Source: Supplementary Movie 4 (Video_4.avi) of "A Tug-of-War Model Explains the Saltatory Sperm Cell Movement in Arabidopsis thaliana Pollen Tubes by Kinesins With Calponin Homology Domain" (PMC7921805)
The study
The authors germinate Arabidopsis pollen on a gel of germination medium, film the two sperm cells inside growing pollen tubes, track their positions over time, and ask which parts of the cytoskeleton could be involved in their transport. They also use in vitro motor protein assays and computer modelling.

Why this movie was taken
To look at microtubules and sperm cells together in a living pollen tube. The pollen comes from a tubulin marker line (TuA-mCherry); red reports tubulin. The two sperm cells are shown in yellow (partly green in the frames); the paper's other sperm cell films use a histone 2B-mTurquoise marker, but it does not say exactly how they were labelled here. Grey is the transmitted-light image. No drug treatment or mutation is mentioned. Single panel, fluorescence microscope; 16 frames, printed clock 0 to 15 min, so about 1 min apart. Scale bar 10 µm. The ends of the tube (grain or tip) are not labelled.

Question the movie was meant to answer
Where is the tubulin signal relative to the sperm cells, and how do the positions of both behave over time?

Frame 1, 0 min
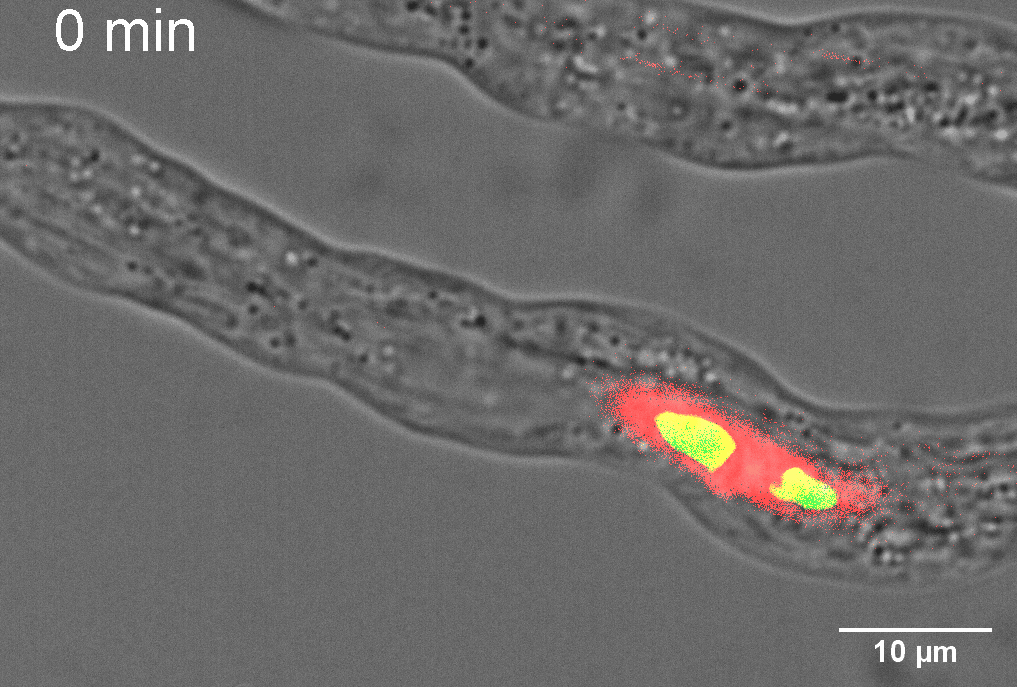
A pollen tube is one long vegetative cell that carries two smaller sperm cells inside its cytoplasm, delivering them to the ovule because they cannot swim. From other work, the sperm are joined to each other and usually linked to the vegetative nucleus as a male germ unit. Actin and myosin drive most organelle streaming in the tube, while microtubules run mainly lengthwise, and their part in sperm transport is less settled. The experiment asks whether tubulin stays with the sperm as they change position, which could support a role in transport but would not prove one.

At the start, the sperm pair lies in tandem along the tube axis, with the two sperm signals about 8 µm apart centre to centre. TuA-mCherry forms one continuous spindle-shaped domain, nearly 20 µm long, that encloses both and tapers at each end. Elsewhere tubulin barely registers, with only faint streaks beyond the sperm and in the neighbouring tube, so it is strongly enriched here, although the saturated display may hide weaker microtubules. Single filaments are unresolved: the signal could be microtubules within the sperm cells, which form basket-like arrays with a tail in other plants (PMC4322846), a surrounding vegetative array, unpolymerised tubulin, or a mixture. The granule-poor zone just beyond one end of the pair is possibly the unlabelled vegetative nucleus or a vacuole. Direction of travel cannot yet be judged.

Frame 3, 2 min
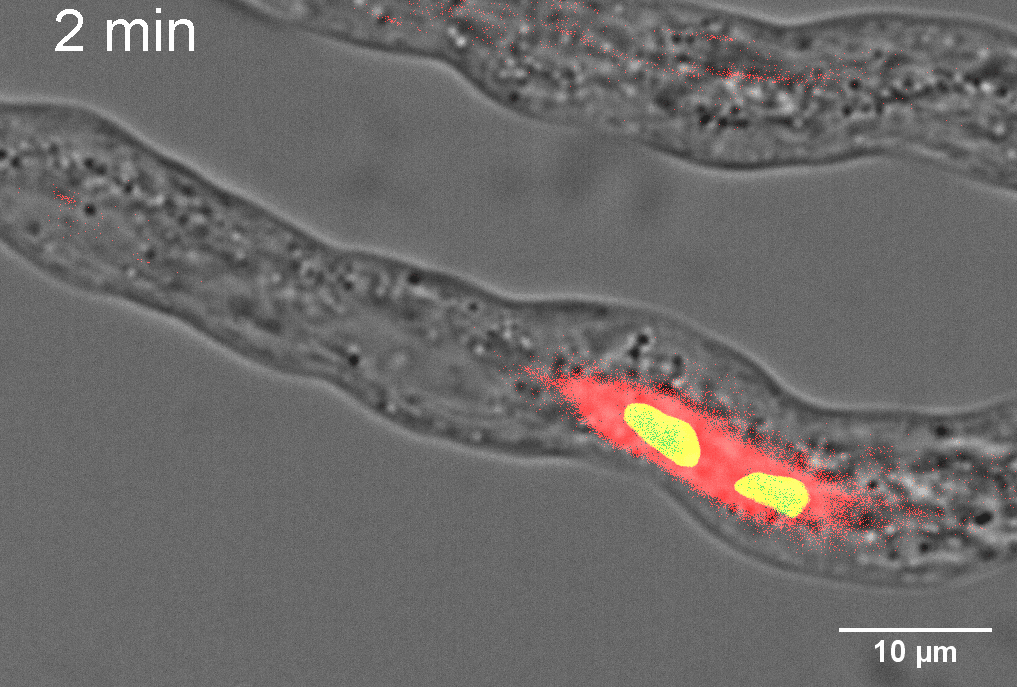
The sperm pair is now moving as a unit along the tube, toward the granule-poor zone. Each sperm shifts about 2 µm in 2 min while their spacing stays near 8 µm, as expected if they are physically joined. The tube wall stays put, so this is movement within the cell. At roughly 1 µm/min (under 0.02 µm/s) it is more than tenfold slower than actomyosin-driven lipid droplets in Arabidopsis pollen tubes, which average about 0.2 µm/s (PMC10346980); here the granules are thoroughly rearranged between frames, so the sperm are not simply swept along at organelle speed. A tether, drag or opposing forces could slow them.

The TuA-mCherry domain travels with the pair and also changes shape: its leading end draws out into a thin taper by 1 min and ends up about 4–5 µm further on, outpacing the sperm. That could be microtubules extending or bundling ahead, or a sperm-cell projection stretching or coming into focus. Comigration alone cannot show whether tubulin pulls or is carried. Whether this direction leads to the tip is still unknown.

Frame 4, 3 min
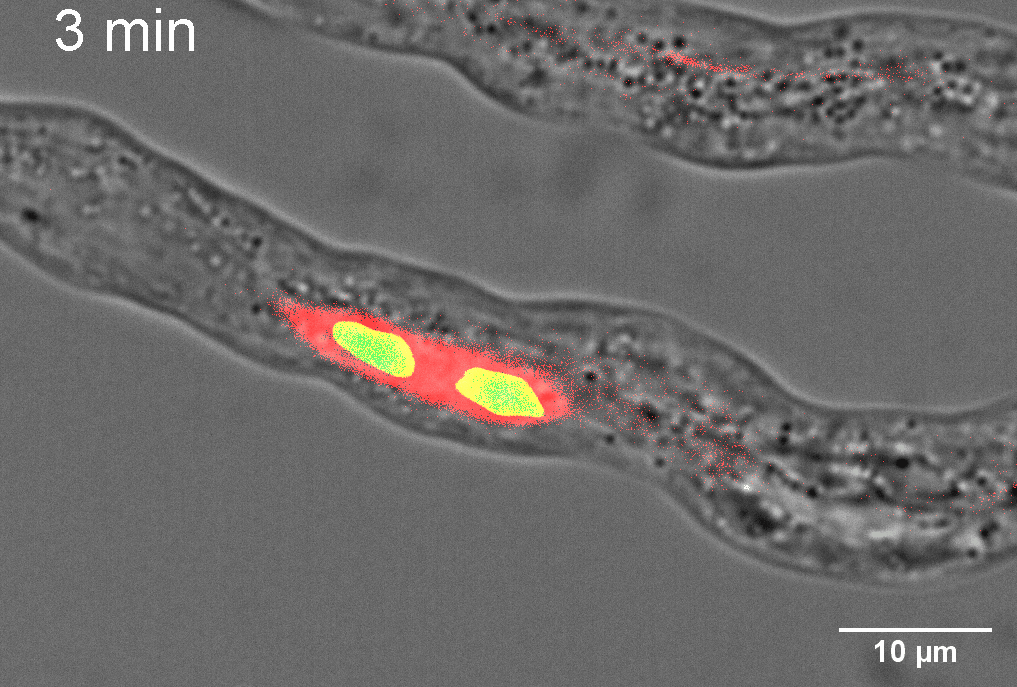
The sperm pair has switched from creeping to a rapid run: both sperm travel about 19–20 µm along the tube in one minute, some twentyfold faster than before, in the same direction. Averaged, that is roughly 0.3 µm/s, and a brief burst between frames could have been faster. This matches or slightly exceeds the mean speed of lipid droplets in Arabidopsis pollen tubes (about 0.2 µm/s, PMC10346980), so during this run the pair could be carried with streaming organelles. A released tether, reduced drag or new engagement with motor-driven flow could explain the jump; the frames cannot separate these, or actin- from microtubule-based force. The pair now occupies the place where the granule-poor zone lay, so that zone is not a fixed compartment: it has moved on or dispersed.

Sperm spacing stays at 8–9 µm, so the pair withstands the run as a unit. The dense TuA-mCherry domain goes with it, keeping its roughly 20 µm spindle shape, which suggests tubulin in or attached to the sperm rather than a fixed track. Its front taper is shorter relative to the leading sperm, so it did not keep extending ahead. Sparse tubulin signal lies behind the pair, possibly trailing microtubules or vegetative background.

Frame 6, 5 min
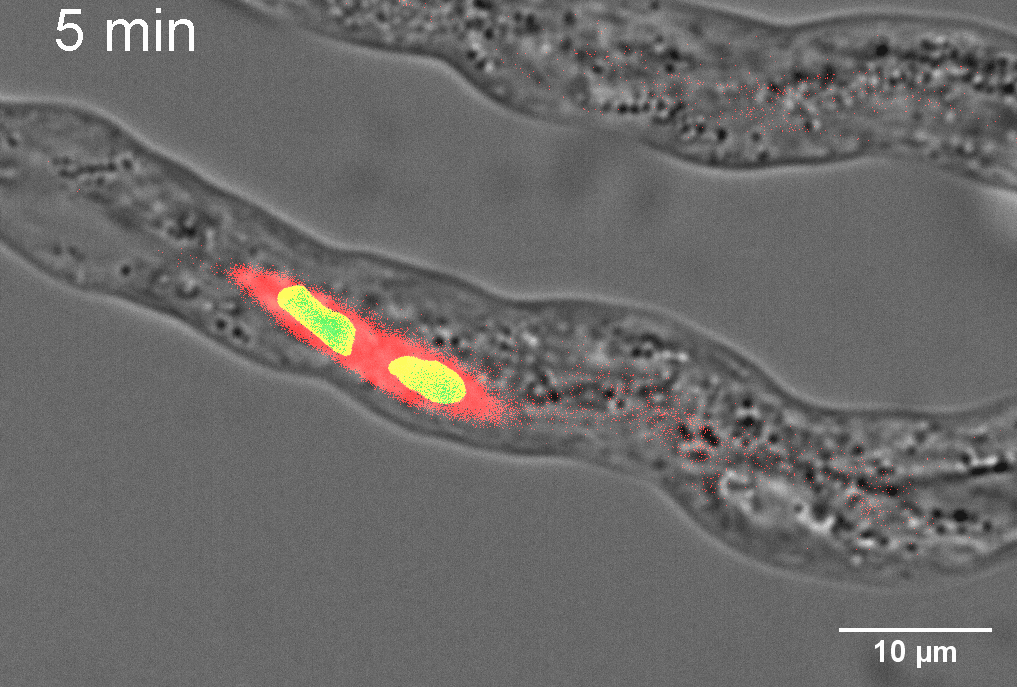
The sperm pair pauses after its run, then moves off again, so transport here is stop-and-go rather than a single sustained dash. From 3 to 4 min it makes almost no headway and only shifts about 1 µm sideways toward the wall. By 5 min both sperm have advanced about 5 µm in the same direction, roughly a quarter of the earlier run's average speed. Their spacing stays near 8–9 µm, and the pair tilts to follow the tube's slope, as a flexible linked unit would.

During the pause, a faint TuA-mCherry thread appears about 3 µm ahead of the dense domain, and the domain's tip then moves along nearly that path. Tubulin also extended forward before the fast run, so the projection may guide or anchor the pair, though focus changes could mimic this. By 5 min the domain is slimmer, still about 20 µm long, with a longer rear taper, perhaps reflecting drag. Sparse tubulin persists behind, while the neighbouring tube's strand fades, through microtubule rearrangement or loss of focus.

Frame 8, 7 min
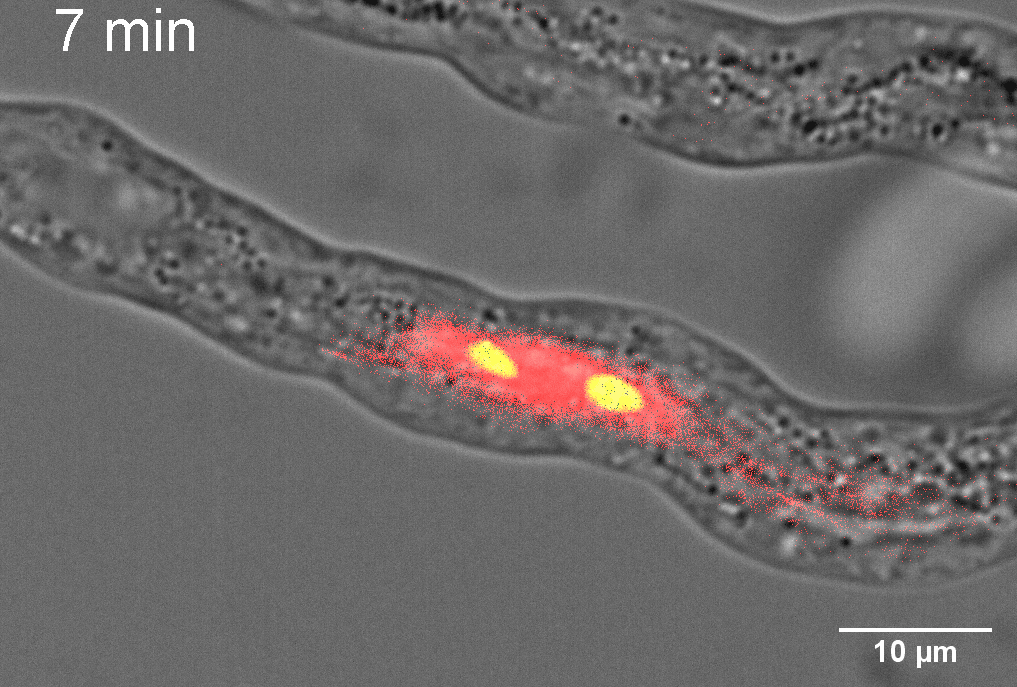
The sperm pair reverses. After running and pausing in one direction, it backtracks along the tube, about 2–3 µm by 6 min and then another 9–10 µm by 7 min, recovering nearly half the ground gained so far. The former rear sperm now leads, and spacing returns to about 8 µm after widening to roughly 9 µm at 6 min, as if the new leader were pulled first through an elastic link. Transport is therefore bidirectional, and my stop-and-go description was incomplete. Switching between opposing motors or tracks, or entry into the opposite streaming lane, could explain it.

TuA-mCherry reverses too. At 6 min its new front forks and extends about 4–5 µm, slightly outpacing the leading sperm, before the larger move. By 7 min faint streaks continue some 15 µm ahead, where I had called sparse tubulin "behind", while a thin tail trails. These could be vegetative microtubules along the route, though tubulin leading does not prove it pulls. The domain's broader, hazier outline and the smaller sperm signals may partly reflect defocus.

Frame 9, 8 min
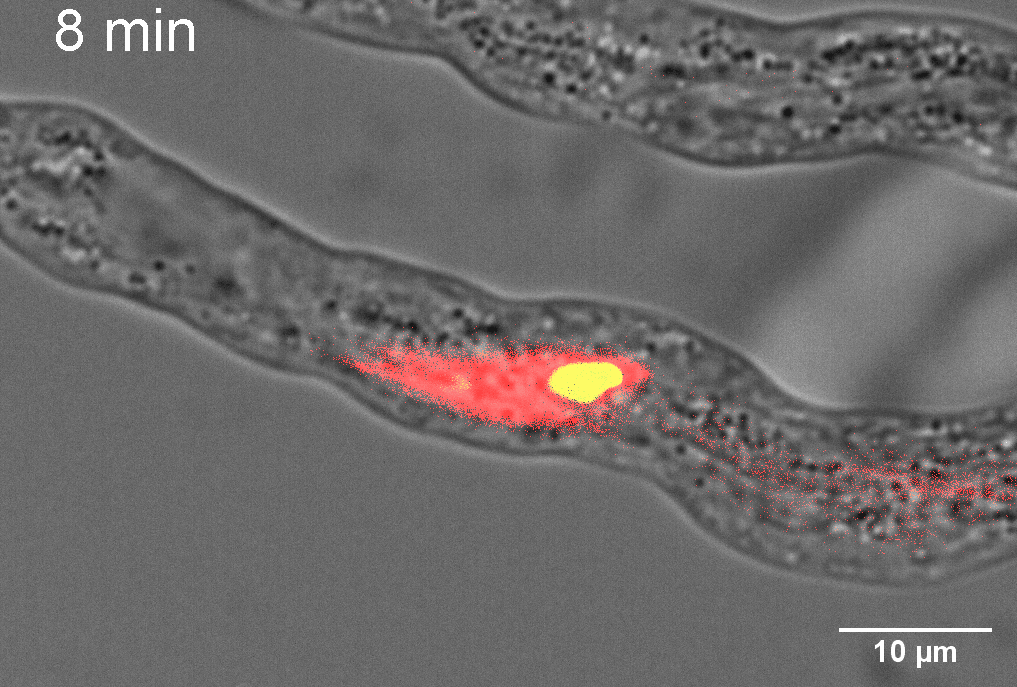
The sperm pair's reverse run has stalled, and the pair appears to have slipped about 2 µm back in its original direction, so transport switches again within a minute. The near-halt supports intermittent or opposing forces over steady flow, since granules around the pair are still being rearranged.

Only one sperm is clearly visible. A faint spot lies about 8 µm away, matching the usual spacing, so the other sperm has probably rolled or tilted out of focus, with the pair intact. The bright signal is larger than either sperm was at 7 min and slightly two-lobed, but it is no larger than a single sperm in several earlier frames, so two overlapping sperm are less likely.

The dense TuA-mCherry domain stays with the sperm and remains about 20 µm long, but its end facing the reverse run is now short and pulled back, while the opposite end tapers over a longer distance. Fainter tubulin streaks persist further along the route without following this retreat, strengthening the idea that they are separate vegetative microtubules. Their presence alone evidently does not keep the sperm moving.

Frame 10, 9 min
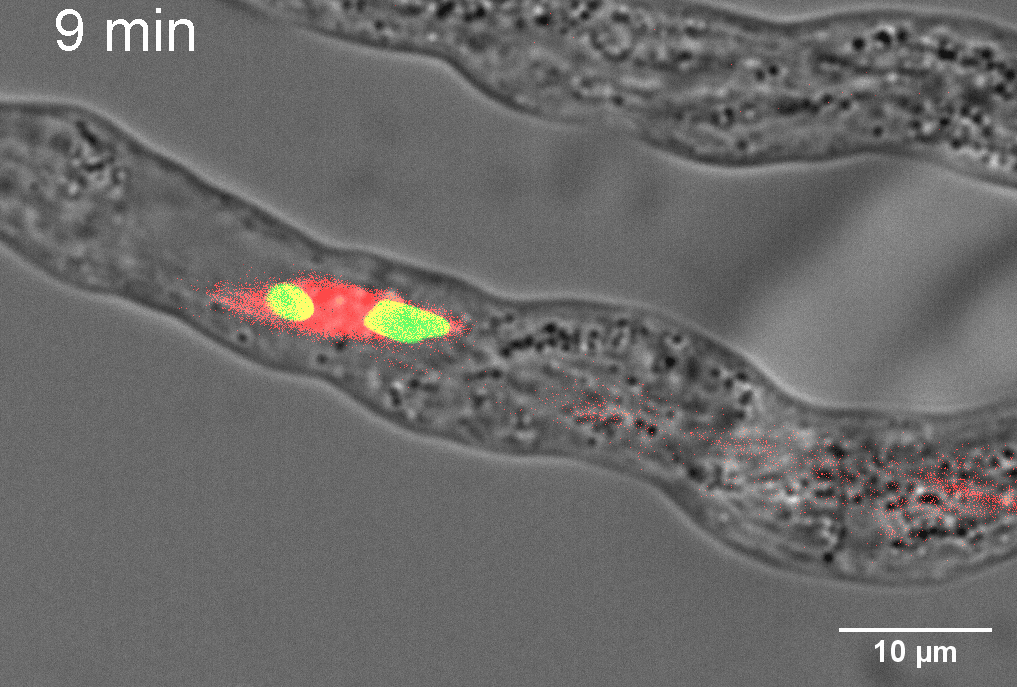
The sperm pair is running again in its original direction. Both sperm advance about 12 µm in one minute (roughly 0.2 µm/s), recovering about all the ground lost in the reversal. The small slip at 8 min was therefore probably the start of this switch. Two distinct sperm are again about 8 µm apart, and the bright and faint signals at 8 min are displaced almost equally. This supports the second sperm having been out of focus, rather than the two having come together. The restored tandem arrangement and spacing also indicate that their connection survived the reversal, although the two sperm look alike, so an exchange of places, which the study films in another tube, cannot be excluded.

The dense TuA-mCherry domain travels with them, but is now slimmer and nearer 17 µm long. It tapers about 4 µm ahead of the leading sperm and only about 1 µm behind the other. Faint tubulin remains along the vacated route, so this pool is not carried along with the pair. Some may be vegetative microtubules, but whether either pool supplies force, rather than actomyosin, remains unresolved.

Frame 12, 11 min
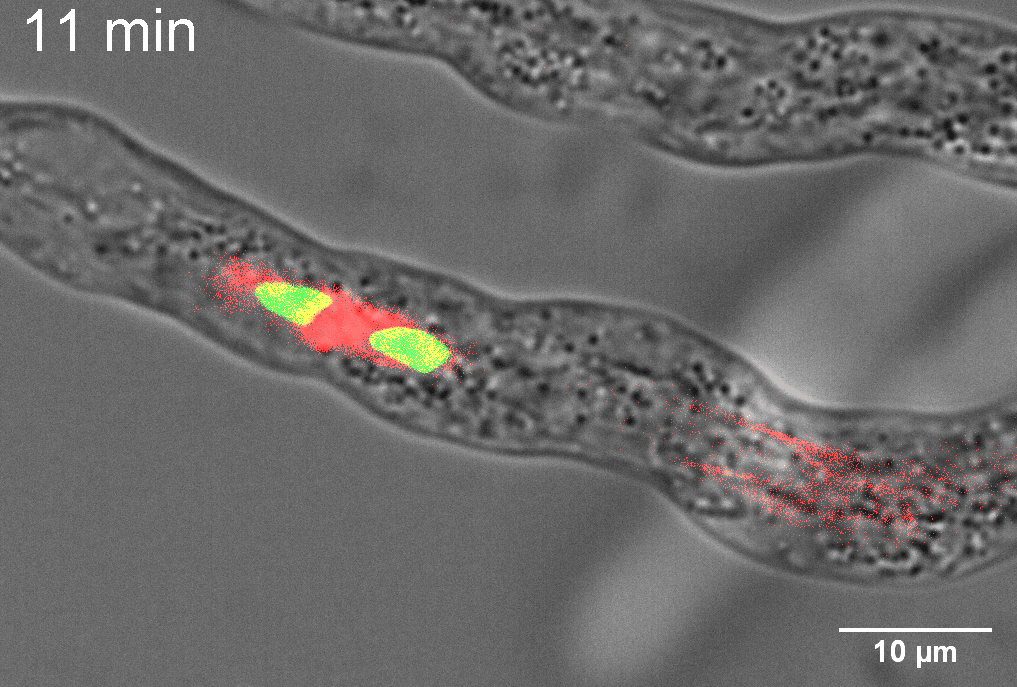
The sperm pair shuttles rather than continuing its run: it backtracks about 3–4 µm by 10 min, then regains nearly the same distance by 11 min, for almost no net progress. Granules rearrange around it and enter the clear zone ahead, so the cytoplasm is still active. Opposing motors or alternating engagement with streaming lanes could produce this. The rear sperm moves farther in the backtrack and spacing widens to nearly 9 µm before relaxing to about 8 µm, again consistent with a stretchable link pulled by its leading member.

The dense TuA-mCherry domain follows both moves, but its longer projection stays on the original forward side even while the pair backs up. This weakens the idea that tubulin must extend ahead of each move.

Well behind the pair, sparse tubulin sharpens into several lengthwise streaks by 11 min, probably vegetative microtubule bundles that formed or came into focus. They lie some 18 µm or more from the rear sperm, with no visible continuous connection to it.

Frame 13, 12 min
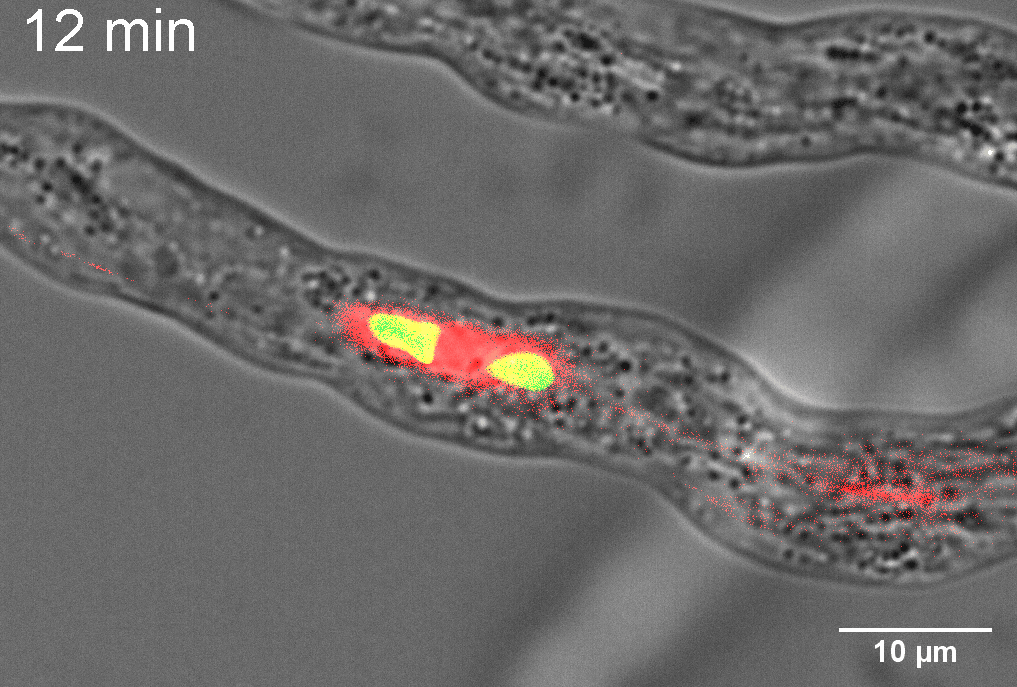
The sperm pair reverses again, backtracking about 7–8 µm in a minute (roughly 0.13 µm/s) toward the sparse tubulin bundles. Both sperm move almost equally and stay about 8 µm apart, so this run doesn't show the stretch-and-relax seen in earlier reversals. The link probably stays under steady load, or recovered between frames.

The dense TuA-mCherry domain reverses with them at nearly unchanged length, about 16 µm, and its longer end still points in the original forward direction, away from the run. From its new front, a faint, broken tubulin thread now spans some 12 µm toward the bundles, where at 11 min I saw no connection. It could be a vegetative microtubule track that the pair follows or is pulled along; in other Arabidopsis tubes, microtubule bundles lie in front of the moving vegetative nucleus in both directions (PMC11211427). But the thread may only have come into focus, and a physical attachment isn't shown.

The distant streaks condense into a stronger central bundle without moving with the pair, and a short streak appears near the wall on the vacated side. Both fit a separate, changing vegetative array.

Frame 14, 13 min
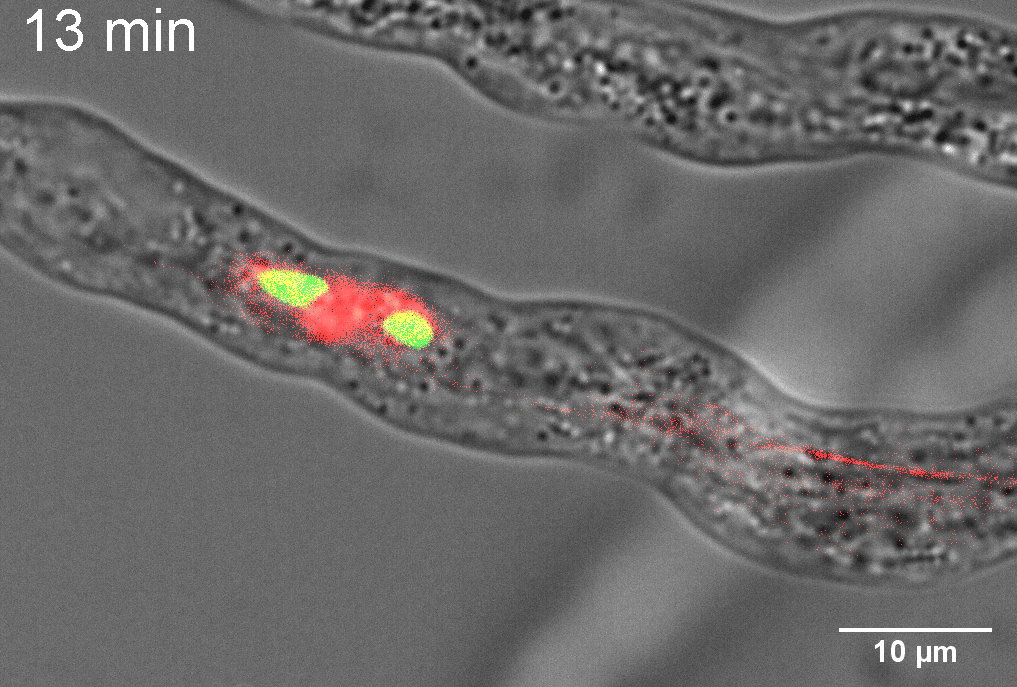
The sperm pair switches direction again, advancing about 8 µm in a minute (roughly 0.13 µm/s) in its original direction and cancelling the last backtrack. Both sperm move equally and stay about 8 µm apart, so the link again transmits the motion without visible stretch.

The dense TuA-mCherry domain travels with them but changes from a slim spindle into a shorter, broader, hazier body, about 14 µm long, with most tubulin bulging to one side between the two sperm signals. It ends the move without a sharp forward projection, so an extension need not be kept through a run; whether one formed briefly beforehand is lost between frames. The sperm cells may have rolled or compressed, although defocus could contribute.

Behind them, the diffuse bundle gives way to a straight, thin thread over 15 µm long, with a broken trace leading toward the pair. This thread lies where the sperm have moved away from and is not carried with them, so it is probably a vegetative microtubule bundle. If it is a track, its presence doesn't set direction; the short streak near the wall ahead has meanwhile faded.

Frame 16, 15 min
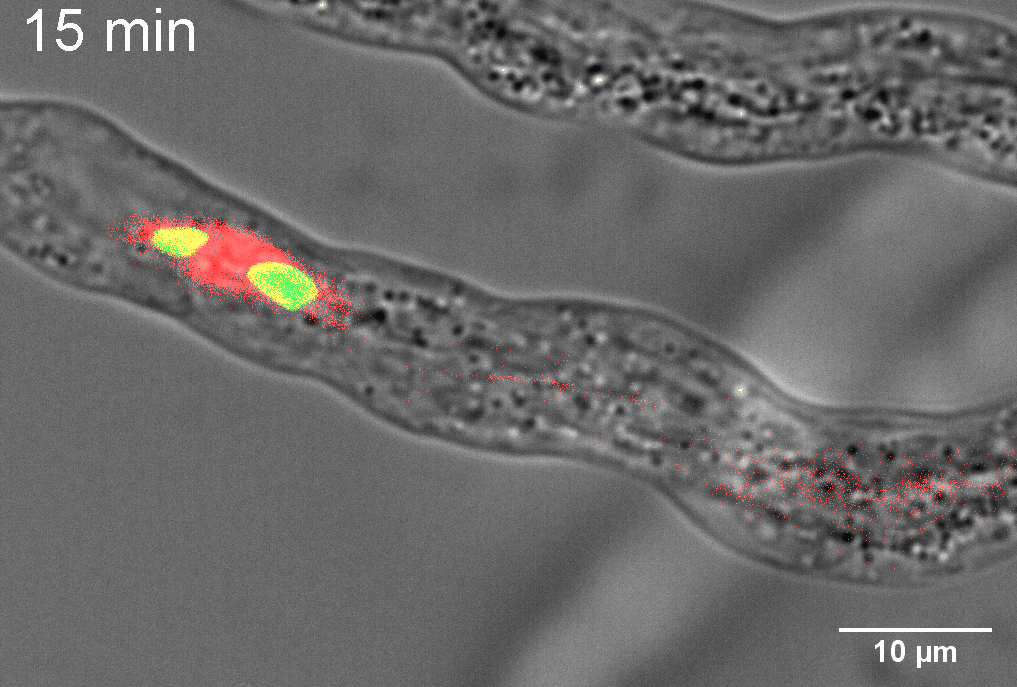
The sperm pair pauses, then makes another run in its original direction. By 14 min it mainly shifts about 1.5 µm sideways; by 15 min the leading sperm has advanced roughly 9 µm and the rear one nearly 10 µm. Their spacing falls from about 8.2 to 7.4 µm, so here the rear sperm catches up. Pushing or dragging from behind, recoil of the link, or tilt could explain this, so a pulled leader isn't the only pattern.

The dense TuA-mCherry domain re-forms a slim, roughly 19 µm spindle during the pause, then broadens between the sperm and shortens to about 15–16 µm during the run. Its shape is therefore reversible, and a forward taper again precedes a run. The end facing the net direction of travel has, however, been the longer one in most frames, before backtracks as well as advances, so it looks more like a lasting asymmetry of the pair, perhaps a sperm-cell projection, than a signal for the next move.

Behind, the straight thread disperses or defocuses, while another appears nearer the pair without visibly joining it. Despite reversals, the sperm reach their farthest point, showing net-biased shuttling. Tubulin stays with them throughout, but whether it drives transport remains unresolved.

